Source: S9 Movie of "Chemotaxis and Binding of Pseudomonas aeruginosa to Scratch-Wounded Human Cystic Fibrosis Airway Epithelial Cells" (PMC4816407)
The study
The authors film the bacterium Pseudomonas aeruginosa over cultured human cystic fibrosis airway epithelial cells (CFBE41o-, grown as confluent monolayers on coverglass), scratch the layer with a needle, and test whether bacterial sensing, flagella and pili affect where the bacteria go and whether they stay.

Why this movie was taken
It is the reference recording, with PAO1 bacteria expressing GFP in plain Ringer, for comparison with a mutant lacking three amino acid receptors and with Ringer containing added amino acids. The epithelial cells are loaded with BCECF only to make them visible; this dye and GFP are both green, and the frames are a single greyscale panel. About 2 bacteria per epithelial cell were added. The layer was wounded after about 2 min of observation. Live confocal imaging, 20x objective, focused about 2–5 µm above the monolayer; the methods give one image every 20 s (60 frames here). No clock or scale bar is printed.

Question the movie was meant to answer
Do the number, position and movement of the bacteria change after the epithelium is scratched, and if so where, when and for how long?

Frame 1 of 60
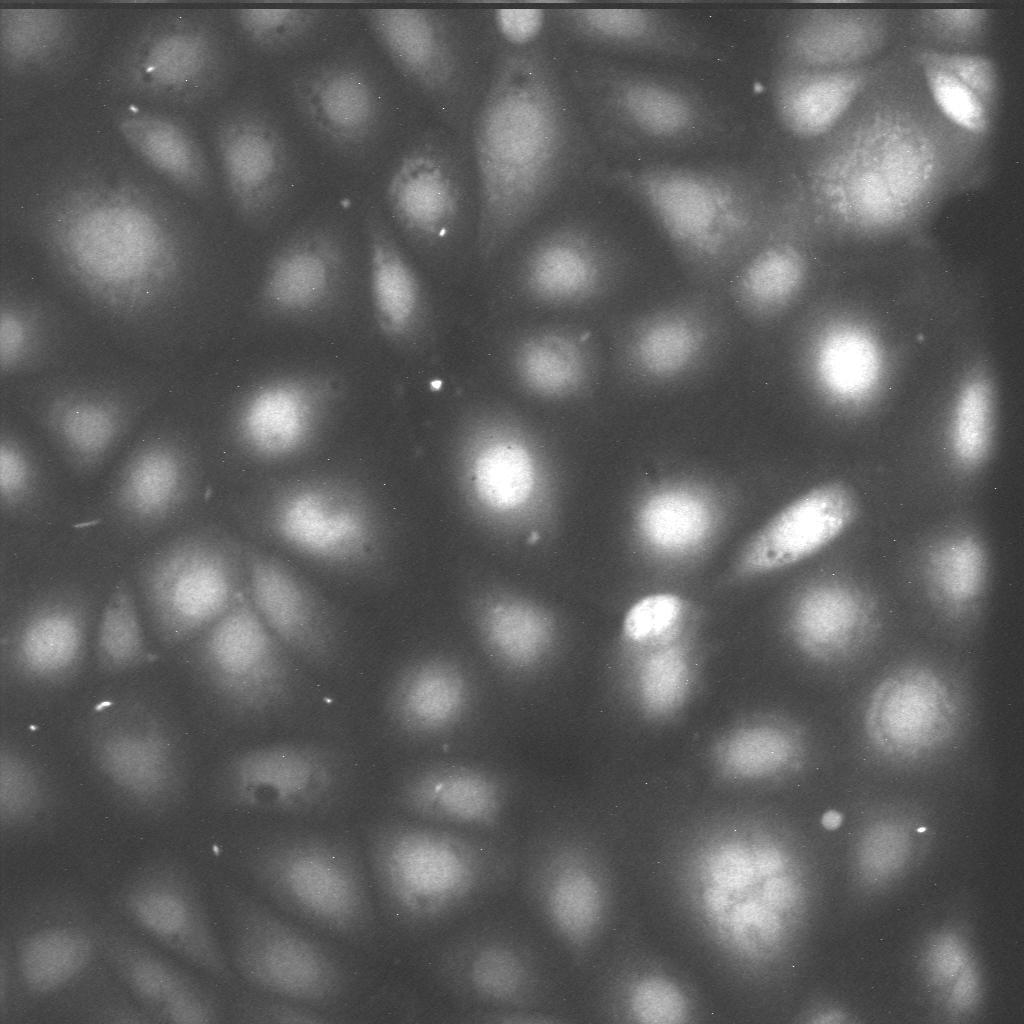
The system pairs a cystic fibrosis airway epithelium with a few motile bacteria in the fluid above it. Epithelial cells joined side by side normally form a barrier that hides their basolateral membranes and matrix and keeps their contents in. *P. aeruginosa* swims with a single polar flagellum, can grip surfaces with type IV pili, and steers by chemoreceptors, including three for amino acids. Scratching should rupture cells, spilling small molecules such as amino acids, and expose new attachment surfaces. The experiment asks whether bacteria then gather at the damage, and whether they arrive by swimming or simply stick where they land.

At present the layer is unwounded and largely continuous. Most cells retain BCECF, implying intact membranes. Their glow is soft because focus lies above them, and its uneven strength probably reflects differences in dye loading and cell height. A few compact, very bright cells may be rounding or poorly attached.

Bacteria are sparse: roughly ten small bright specks or short rods, probably PAO1, are scattered without an obvious focus. One faint streak beside the cells is probably a bacterium swimming during the exposure, but a single frame cannot establish motility or attachment. This is the pre-wound baseline.

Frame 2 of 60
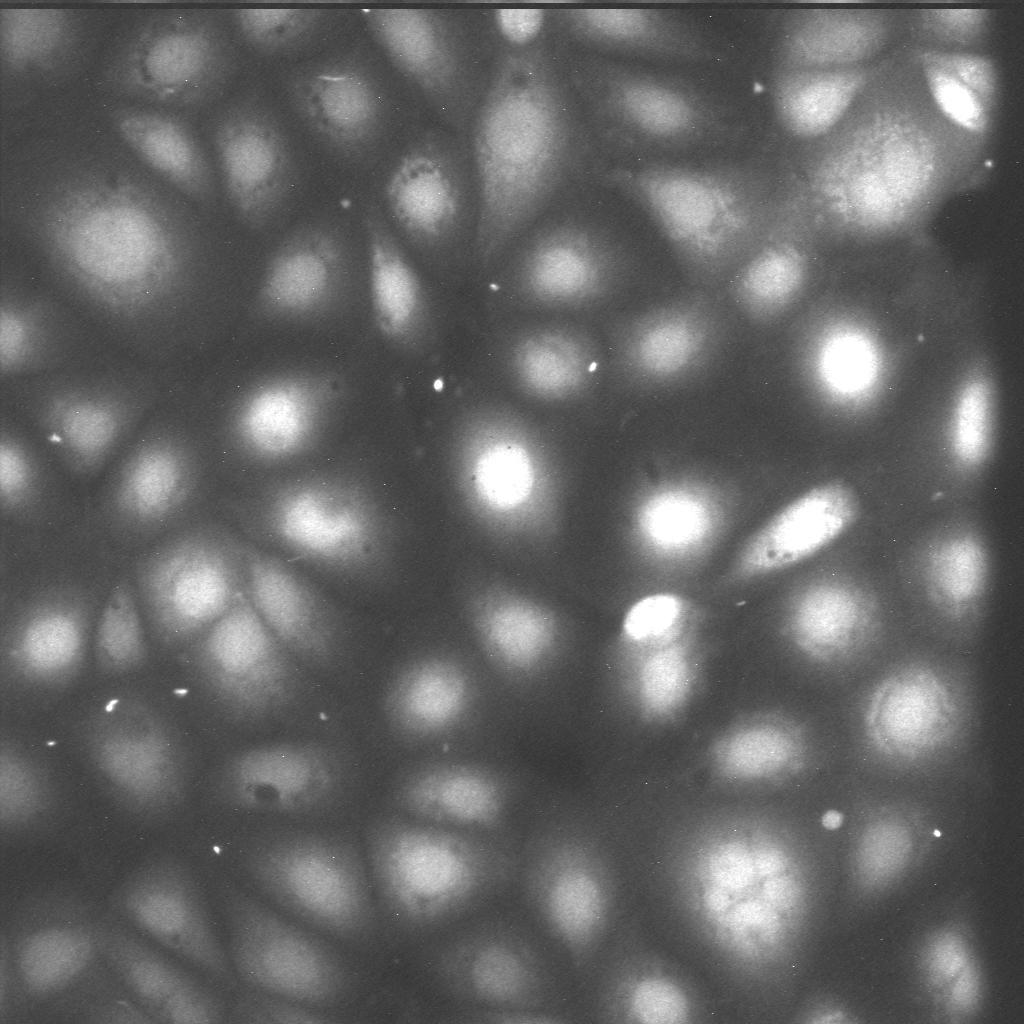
The PAO1 population is already moving over the intact layer, exchanging cells through the focal plane without gathering anywhere. In 20 s, specks beside several epithelial cells have disappeared and a similar number have appeared elsewhere, including new short streaks above the cells. This turnover, plus the streaks, strengthens the earlier guess of swimming. *P. aeruginosa* typically swims tens of micrometres per second, so a bacterium could cross much of the field or leave the thin focal slice between frames, and individual swimmers cannot be matched.

A minority stay put or shift by only a few cell lengths: one bright speck between cells near the centre, another in the lower left, and one beside a lower-right cell. These are probably loosely tethered or attached bacteria, although some could be slow, non-motile or debris.

The epithelial cells keep their positions and BCECF, so no wound has occurred. Bacterial numbers remain low and scattered, which makes this the baseline for judging any later accumulation.

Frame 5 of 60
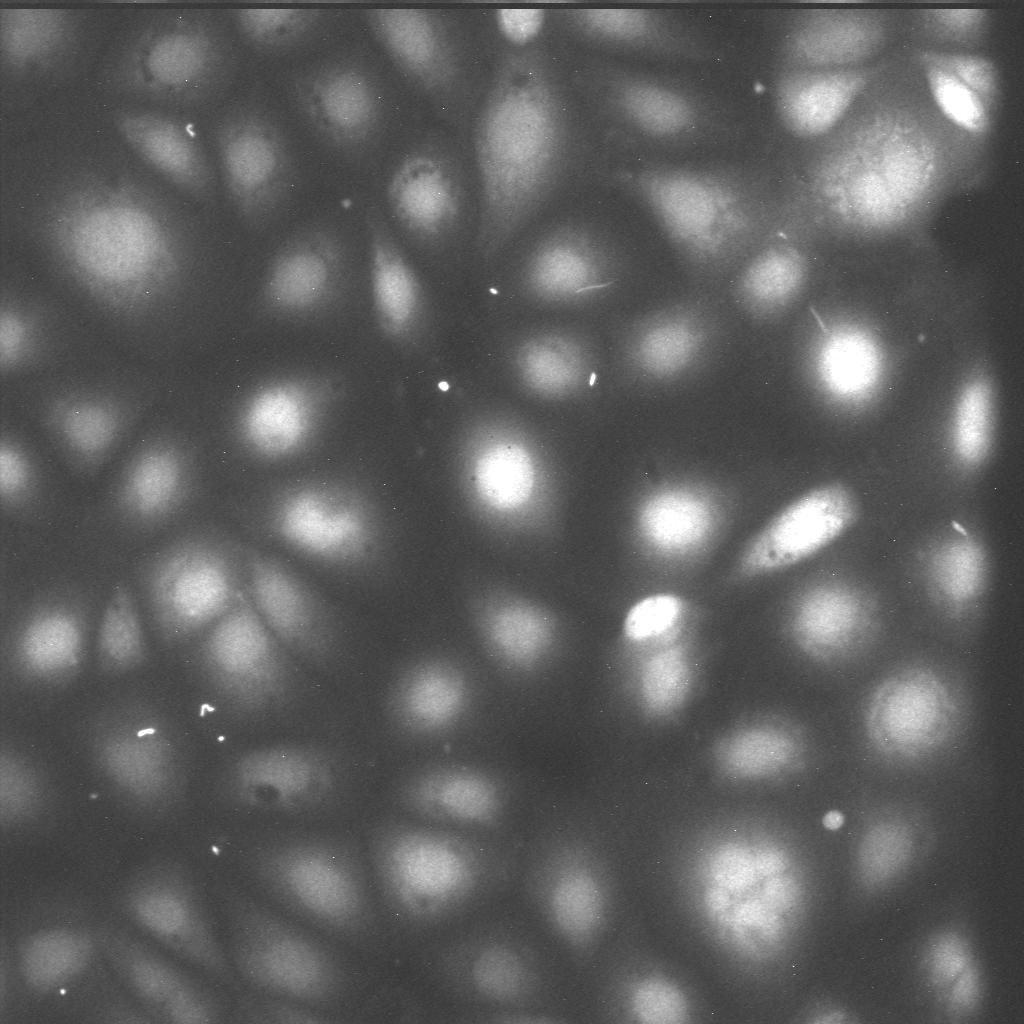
The PAO1 population is still exploring an intact epithelium. Over this minute, swimmers keep entering and leaving the focal slice at about the same low number. Their single-exposure traces are now clearer: smooth arcs beside two cells in the upper half, and hooked traces over cells on the left. The arcs fit flagellar swimming, which often curves near surfaces. The hooks probably record a bacterium turning mid-exposure, as expected if PAO1 reverses its flagellar motor to reorient.

Slower bacteria behave differently. Two specks near the centre hold their places, while the rod beside a central cell pivots and shifts slightly, suggesting a loose or one-ended tether. The speck near the lower-right cell slid steadily away, dimmed and was gone by this frame, so it was probably drifting or swimming slowly, not attached as I suggested.

A few bacteria recur at lower left without building up. The epithelial cells keep their BCECF and shape, so this remains pre-wound behaviour.

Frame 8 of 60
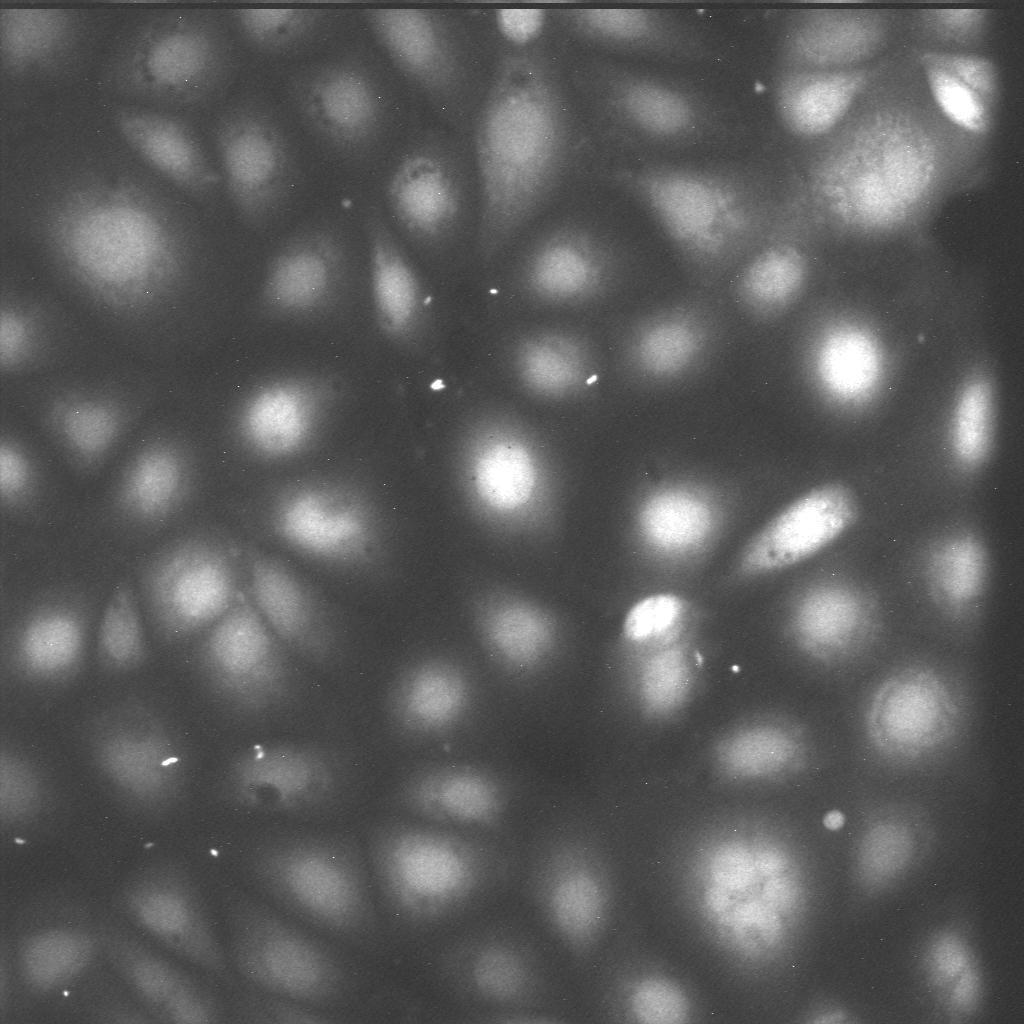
The PAO1 population still shows its pre-wound mix of fast swimmers, slow drifters and held cells, and it gathers nowhere. Fast bacteria cross the focal slice only briefly: a bright straight trace at the left edge and a curved one near a lower-right cell each appear once and are gone 20 s later.

Three slower neighbours at lower left travel in nearly the same direction over the cells, and two can be followed through to now. Their shared path suggests gentle local flow carrying them, although slow swimming is possible. The hooked lower-left bacterium is one of them. Because it persists and keeps changing outline, it is better read as a wobbling slow cell, or perhaps a close pair, than as the swimmer reversing that I proposed.

Several other specks barely move, so the stage is not drifting. The central rod pivots again without leaving, supporting a one-ended tether. The epithelial cells keep their BCECF and positions, so the layer is still unwounded at about 2 min 20 s.

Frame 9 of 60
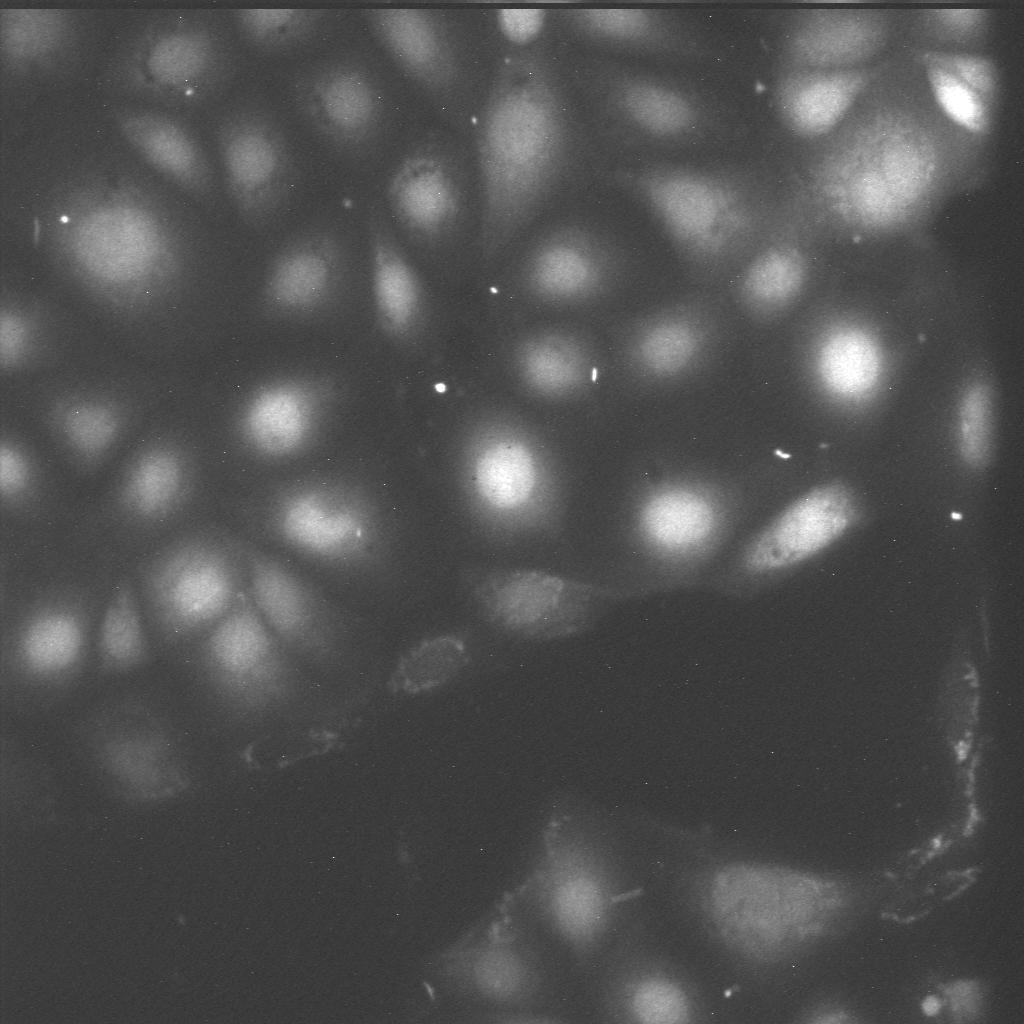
The needle has now torn the epithelium, clearing a broad wound from the lower left toward the right side within one 20 s interval. More than fifteen BCECF-filled cells have vanished or been reduced to remnants, so their junctions and matrix attachments failed mechanically, too fast for retraction or cell migration. Some margin cells remain as ragged, dim outlines, probably torn cells whose dye has leaked. The large lower cell has lost about half its BCECF signal and changed shape, suggesting damage, while cells farther back keep their dye and positions. Ruptured cells have probably released amino acids and other solutes, which these frames cannot show.

PAO1 has not yet accumulated there. The bacteria above the former lower-left cells are gone, probably swept away by the needle or fluid. Elsewhere, short streaks beside surviving cells suggest swimming, though stirring could contribute. Three bacteria over the intact layer hold their places, and one has pivoted again, so their tethers withstood the disturbance.

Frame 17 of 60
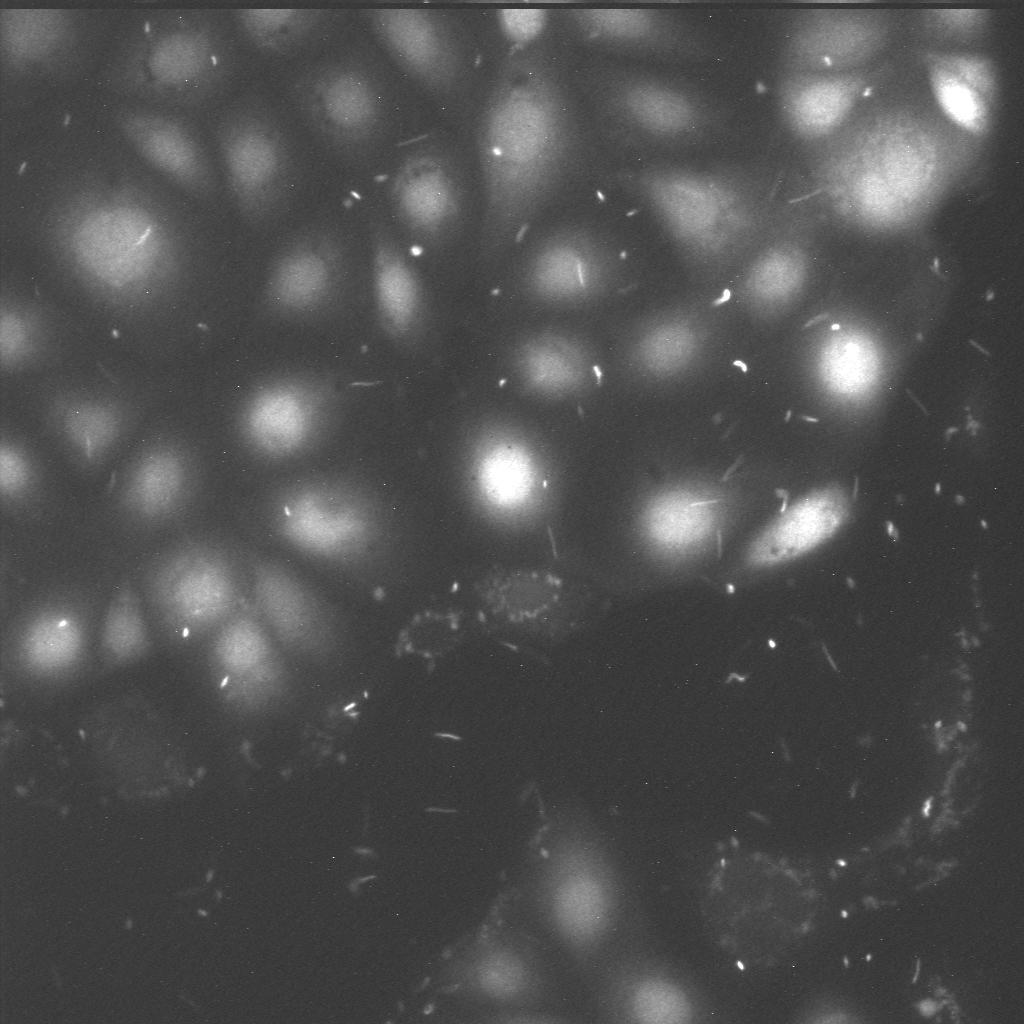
PAO1 is gathering at the injured epithelium, and visible bacteria have climbed from ten to twenty-five to around a hundred in under three minutes. That is far too fast for division, so they must have come from the surrounding fluid. The rise began within 20–60 s of the scratch and spans the bare wound, torn margins and intact cells. Streaks point in many directions, showing active swimming rather than one shared flow. Chemotaxis toward solutes from broken cells is the likely cause, although needle stirring could have contributed.

The damage also kept unfolding: the large lower cell lost most of its remaining BCECF over about a minute, leaving a granular ghost, and the right-edge cell and lower-left margin cell faded too. Leaky membranes probably prolonged the release of attractants.

Most arrivals do not stay put, but one bacterium lodged beside the spindle-shaped margin cell within a minute of the scratch and has held there since, and others probably sit on ghosts, where dye-retaining debris looks similar. One central bacterium that looked securely tethered has since left; the central rod remains.

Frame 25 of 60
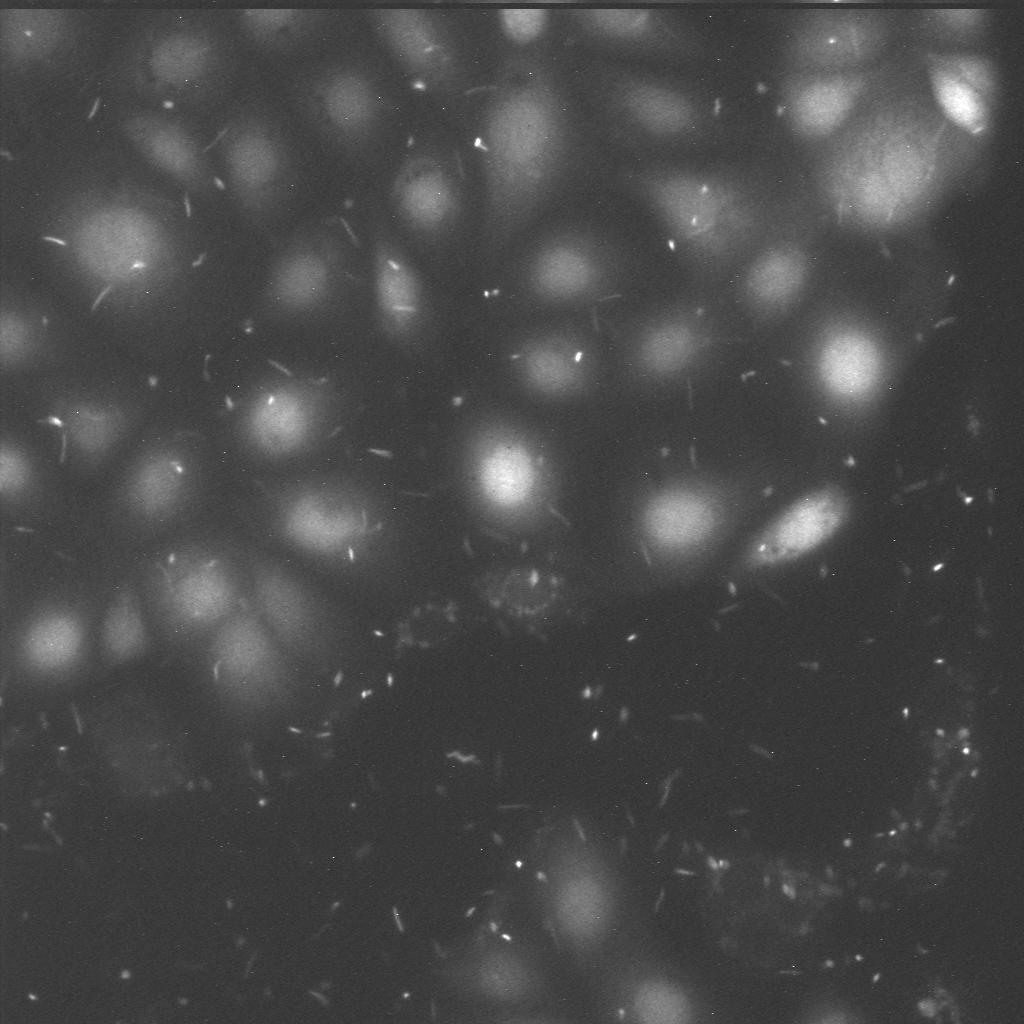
PAO1 is still accumulating more than five minutes after the scratch, with about 150 bacteria now visible. The bare wound has changed most: its once sparse lower-left part is now strewn with specks and short streaks, while bacteria have also become more numerous over intact cells. Streaks still point in many directions and most positions turn over within 20 s, so swimmers are being retained in the region without settling. Sustained recruitment favours chemotaxis over needle stirring, which should have died away, though the receptor involved cannot be told here. Small solutes diffuse hundreds of micrometres in minutes, so a broad attractant cloud probably explains the gathering over uninjured neighbours.

A minority stays: the bacterium beside the spindle-shaped margin cell has held for another 160 s, and one between intact cells has kept the place it held before the wound. Other attachments proved temporary. The central rod slipped from its spot about 100 s ago after some five minutes of pivoting, and a similar rod, perhaps the same one, now lies a short way off; the speck beside the brightest central cell has also left. The large lower ghost has lost its round outline, probably as its remnants collapsed, and bright spots on it may be bacteria or debris.

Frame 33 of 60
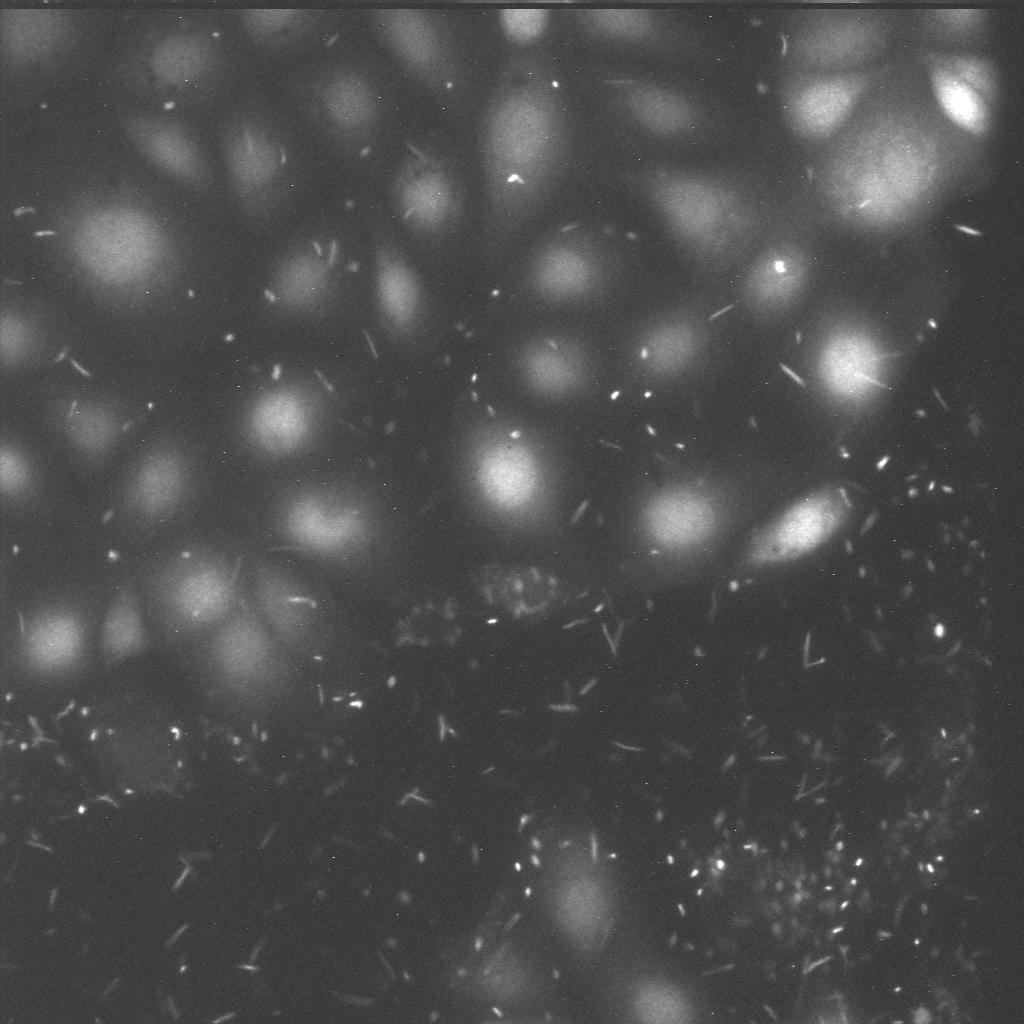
PAO1 is now also concentrating at the dead cells, so a dense local build-up has been added to the broad gathering about eight minutes after the scratch. Roughly 300 bacteria are visible, the most so far. The large lower ghost carried a handful of specks at the last note. It began filling about a minute later and now holds dozens, with smaller build-ups along the torn right margin and around the lower-left ghost. Since these specks multiplied, most are bacteria and not the debris I allowed for.

Many over the lower ghost make compact spots instead of streaks, so they are probably slowed or attached, perhaps to exposed membrane or matrix; the bacterium beside the spindle-shaped margin cell has also stayed. In the bare wound, swimmers have nearly doubled, and sharp V-shaped traces now give good evidence of mid-exposure reversals, which in tracked *P. aeruginosa* turn the path by about 166° (PMC4817248).

Intact cells retain BCECF. Swimmers over them rose further, peaked one to two minutes ago and are now back to about the number at the last note, without forming local clusters. Chemotaxis toward leaking remnants followed by trapping there probably explains the build-up, though the two small central ghosts gained few bacteria, so remnants are not equally attractive or adhesive.

